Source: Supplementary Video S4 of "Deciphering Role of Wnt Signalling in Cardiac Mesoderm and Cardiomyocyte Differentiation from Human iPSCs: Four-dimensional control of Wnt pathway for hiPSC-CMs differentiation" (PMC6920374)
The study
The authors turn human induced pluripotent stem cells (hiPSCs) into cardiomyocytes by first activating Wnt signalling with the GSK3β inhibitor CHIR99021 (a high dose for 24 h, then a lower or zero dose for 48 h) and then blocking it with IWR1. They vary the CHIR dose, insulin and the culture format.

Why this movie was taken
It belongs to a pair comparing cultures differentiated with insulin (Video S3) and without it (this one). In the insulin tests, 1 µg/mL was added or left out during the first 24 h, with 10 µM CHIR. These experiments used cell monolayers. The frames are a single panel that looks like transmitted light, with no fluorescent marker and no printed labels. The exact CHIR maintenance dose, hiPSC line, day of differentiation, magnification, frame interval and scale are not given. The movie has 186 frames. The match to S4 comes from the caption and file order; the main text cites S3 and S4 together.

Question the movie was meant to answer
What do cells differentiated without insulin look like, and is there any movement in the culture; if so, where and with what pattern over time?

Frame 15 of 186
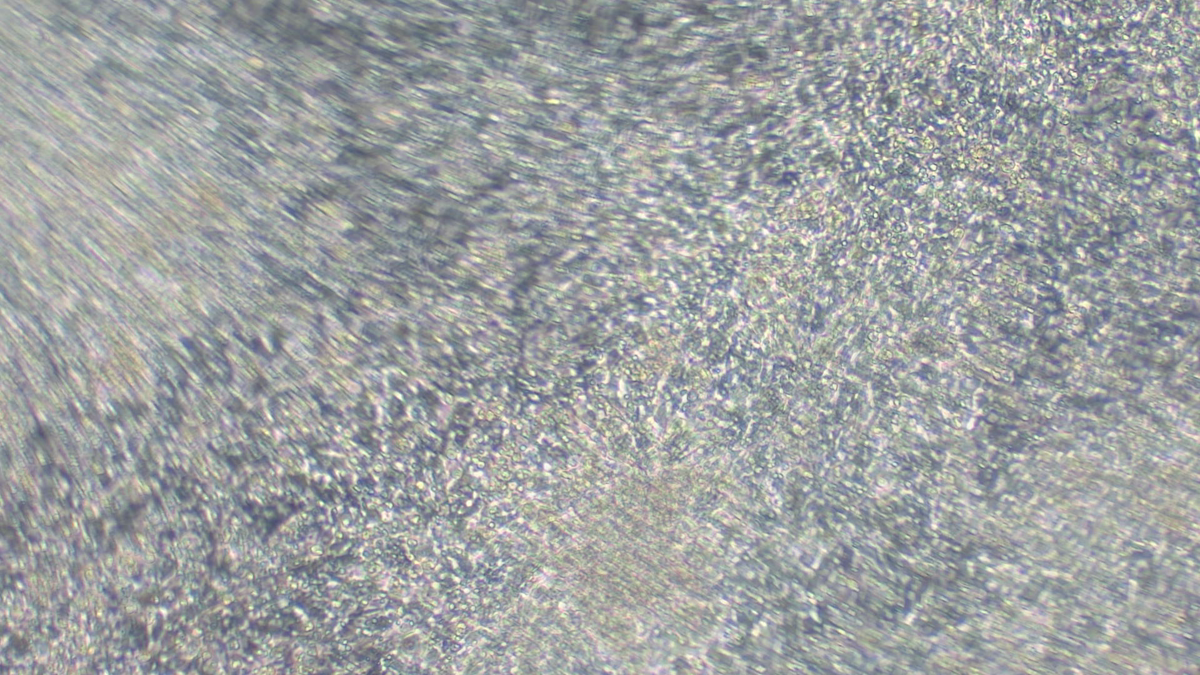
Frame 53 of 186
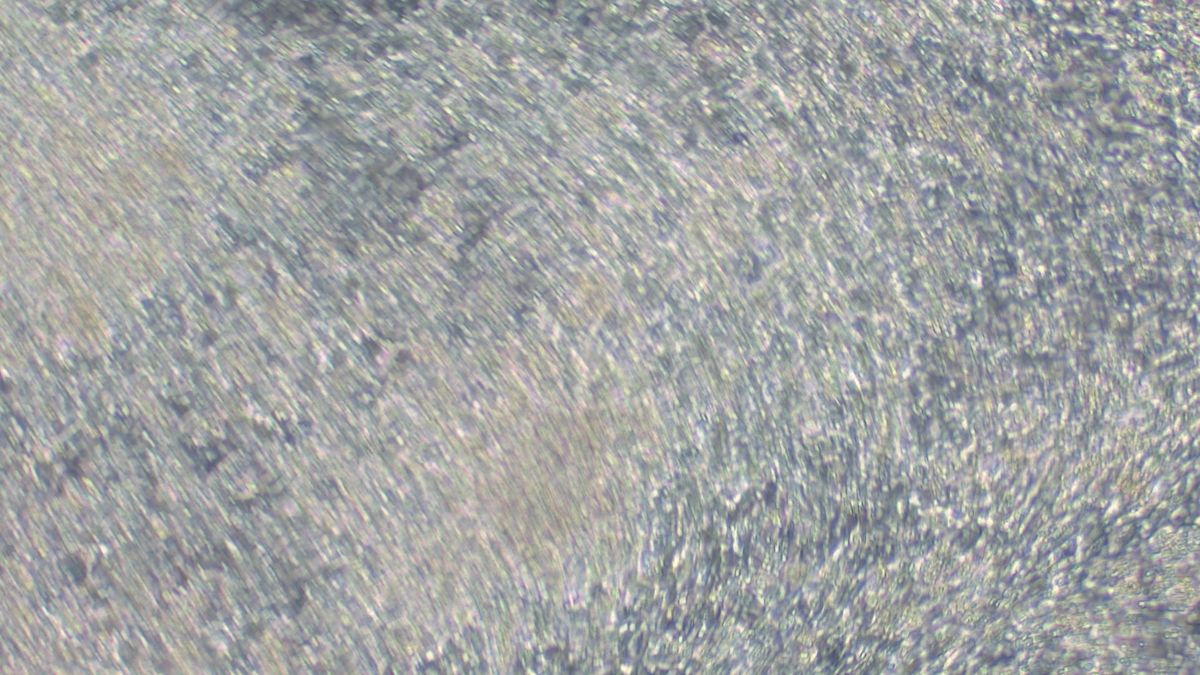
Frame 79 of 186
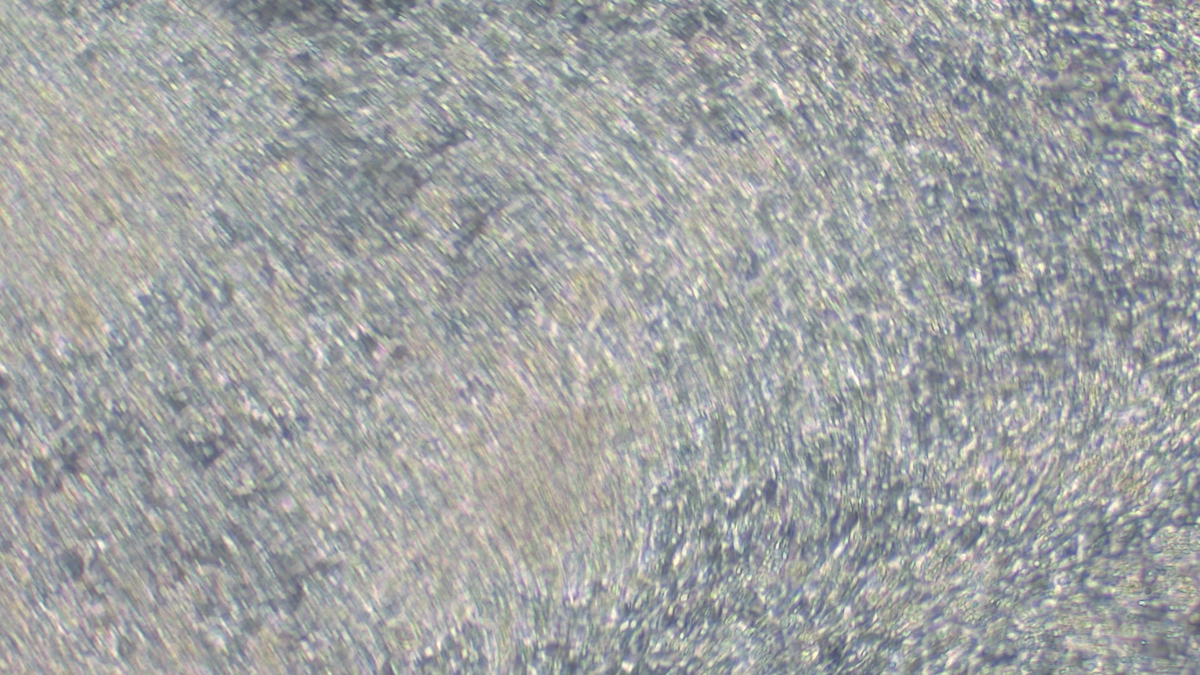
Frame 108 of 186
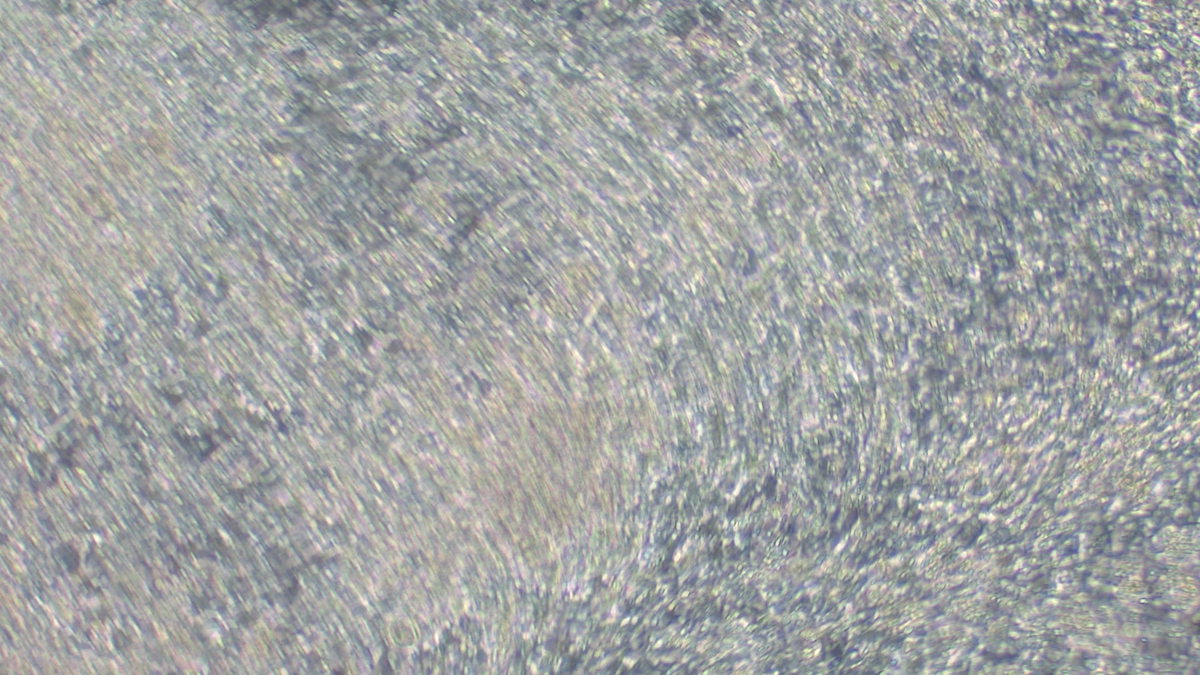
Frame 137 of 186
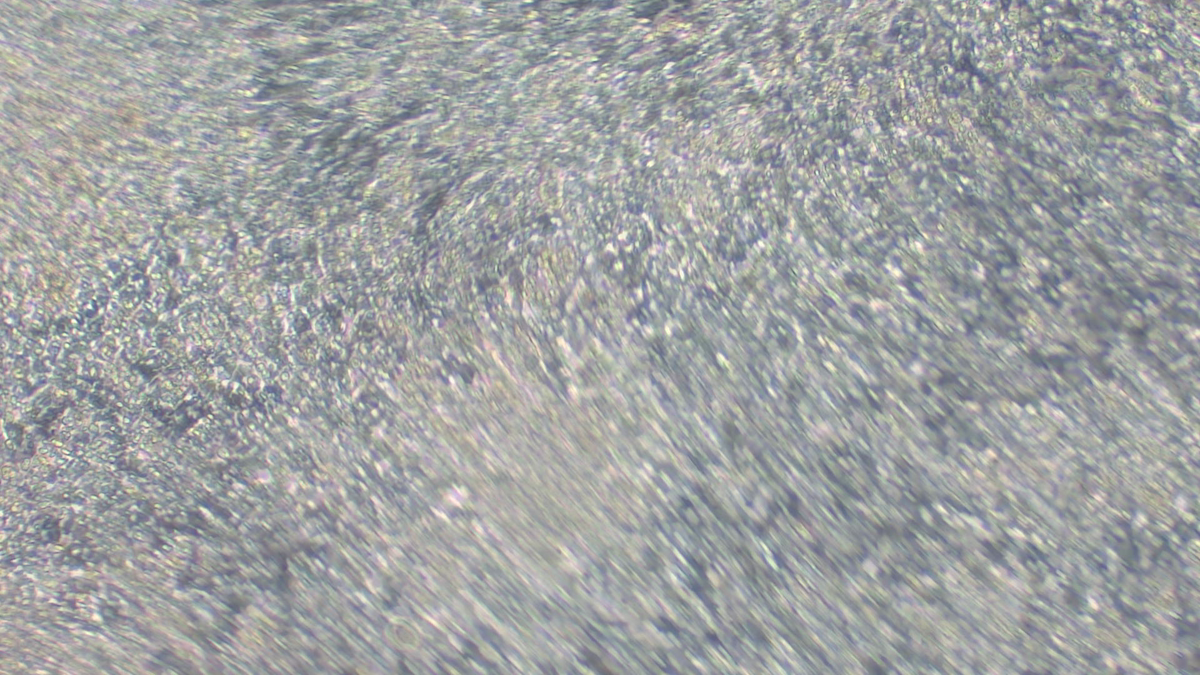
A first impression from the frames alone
The alternation may lie in the return (relaxation) stroke while the contraction stroke stays nearly constant. Seen: a full return precedes a shallow pull, and a short return precedes a deep pull. Inference from geometry: in this order the two kinds of pull cover similar distances, because start and end shift together. The returns must then alternate long (deep to full) and short (shallow to short). Simple alternation of contractile force would be expected to give alternating large and small pulls. This pattern instead looks like a constant stroke on an alternating baseline, pointing to incomplete relaxation, residual tension or viscoelastic memory. It qualifies the summary's statement that each stroke's length changes little, which should hold for pulls more than for returns.

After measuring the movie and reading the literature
Beating heart-cell sheet alternates its return more than its pull
In one sheet of lab-grown human heart cells, every second beat starts from a less fully returned position, so the slow return is alternately short and long everywhere measured, while the quick pull alternates less but is truly constant in only two of fifteen places.

The pull is not constant, and the cause could not be tested. In Video S4 the sheet rocks along one diagonal, a quick stroke up-left and a slower one back. Tracking 15 windows through all 186 frames gives positions good to about half a pixel. Twelve complete beats alternate in every window: an A beat starts from a fuller return and stops shallow; a B beat starts less returned and ends deeper.

The return does carry more of the alternation, in 15 of 15 windows: at the centre, returns are 94 and 122 px and pulls 105 and 111 px. But pulls alternate consistently in 13 of 15 windows, B longer in nine, A longer in four on the right; they are near-constant in two. At the far lower-right corner, which the reader named, they differ by 16%. Pull alternation is the difference of start and end alternations and return alternation their sum, so a constant pull is a local cancellation.

Timing needed correction. Frames are unevenly sampled, steps covering one or two time units, so the raw rhythm is false; corrected beats come every 22-23.6 units. End positions are little affected, since they repeat closely over six cycles.

For incomplete relaxation: the return after A is shorter and slower, and the interval before B slightly shorter. Against: time for return is nearly equal in both classes, the sheet dwells as long at the low position as at the high one, and it is the shallow, briefer beat that is followed by the poor return. Residual tension remains open.

Start-position alternation grows from 4 px upper-left to 28 px lower-right, where A pulls also appear late (partly dependent on sparse B sampling). I had also read local strain as placing the alternation in the pull; thinning the better-sampled A beats showed this is secure in only one of eight quads. My best reading is ordinary two-beat mechanical alternans, regionally uneven, perhaps with elastic recoil, at about even odds.

Of five other movies, S2 repeats the return-dominant pattern (returns 8-15%, pulls 4-8%), S3 alternates about equally in both strokes, and S1, S5 and S6 were not testable. Because S3 is the insulin culture, alternation is not confined to the insulin-free one.

The paper's passages, Figures 1 and 4, Supplemental Figures 4 and 5 and captions show no alternation or motion trace. Alternans in human iPSC sheets is already known under isoproterenol. What remains new is the pull/return split in one movie; limited searches found no paper reporting it.

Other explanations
1) Incomplete relaxation or residual tension, the reader's reading (about 20%). For: return after A shorter and slower; B starts less returned (15/15 windows); the interval before B is slightly shorter (about 22 vs 23.5 units). Against: mid-return to mid-pull time nearly equal for A and B (11.4-12.5 units); dwell within 6 px of the return end is not shorter at the low position (3.3-4.1 vs 2.9-3.5 units); the shallower, shorter beat is the one followed by the poor return, opposite to a simple time-limited model. Decisive tests (diastolic calcium, resting force, slower pacing) cannot be run.
2) Elastic recoil: a deeper pull rebounds further (about 20%). For: faster, longer return after B. Against: does not explain why A stops shallow; in S3 the starts alternate with almost equal depths.
3) Sampling or tracking artefact (under 3% for end positions). Uneven sampling is real and affects timing and peak strain; end positions repeat within about 1-2 px in most windows over six cycles, but (2,4) scatters by 3.6 px in A.
4) Alternating activation or 2:1 activation outside the field (about 7%): not excluded. Both beat types run upper-left to lower-right.

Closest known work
Nearest: PMC11666346 (opened). hiPSC-CM sheets show alternating large and small contractions, also while beating spontaneously, under isoproterenol in atmospheric CO2; calcium falls to the same baseline each beat. Same: two-beat mechanical alternans in human iPSC sheets. Differs: drug-induced, force height only. Left as new: the split of displacement into pull and return, and its change of sign across the field, in one movie. Its flat calcium baseline argues against a diastolic-calcium cause if the mechanism is shared.
PMC8041714 (opened): omecamtiv mecarbil slows relaxation and evokes alternans with partial filling in rat; relaxation-linked alternans is known in vivo.
PMC7511828 (opened): hiPSC-CM sheets contract from several sites and a central region may be passively stretched; no alternation in the passages read.
PMC12109786 (opened): NO-donor sarcomere-shortening alternans in single rat atrial cells.
PMC11458432 (opened): concordant and discordant alternans from calcium signals in cultured cardiac tissue.
PMC11542333 (abstract only): combined systolic and diastolic Doppler alternans in a patient.

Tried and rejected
Raw frame intervals as beat timing: uneven sampling makes the apparent irregular rhythm. Plateau length in frames as diastole: same artefact. Local strain as general proof that alternation lies in the pull: withdrawn except quad (1,3) after thinning A. Axis strain as direct contraction readout: area strain is uncorrelated with mean displacement (r=0.03). Streaky texture as double exposure: no separate ghost peaks in local autocorrelation. Depth versus next return within a class: not run, scatter is near measurement level. S3 frames after 127 excluded from its table because of sampling gaps; S3 window (1,3) gave no clear pattern (return 0.1%).

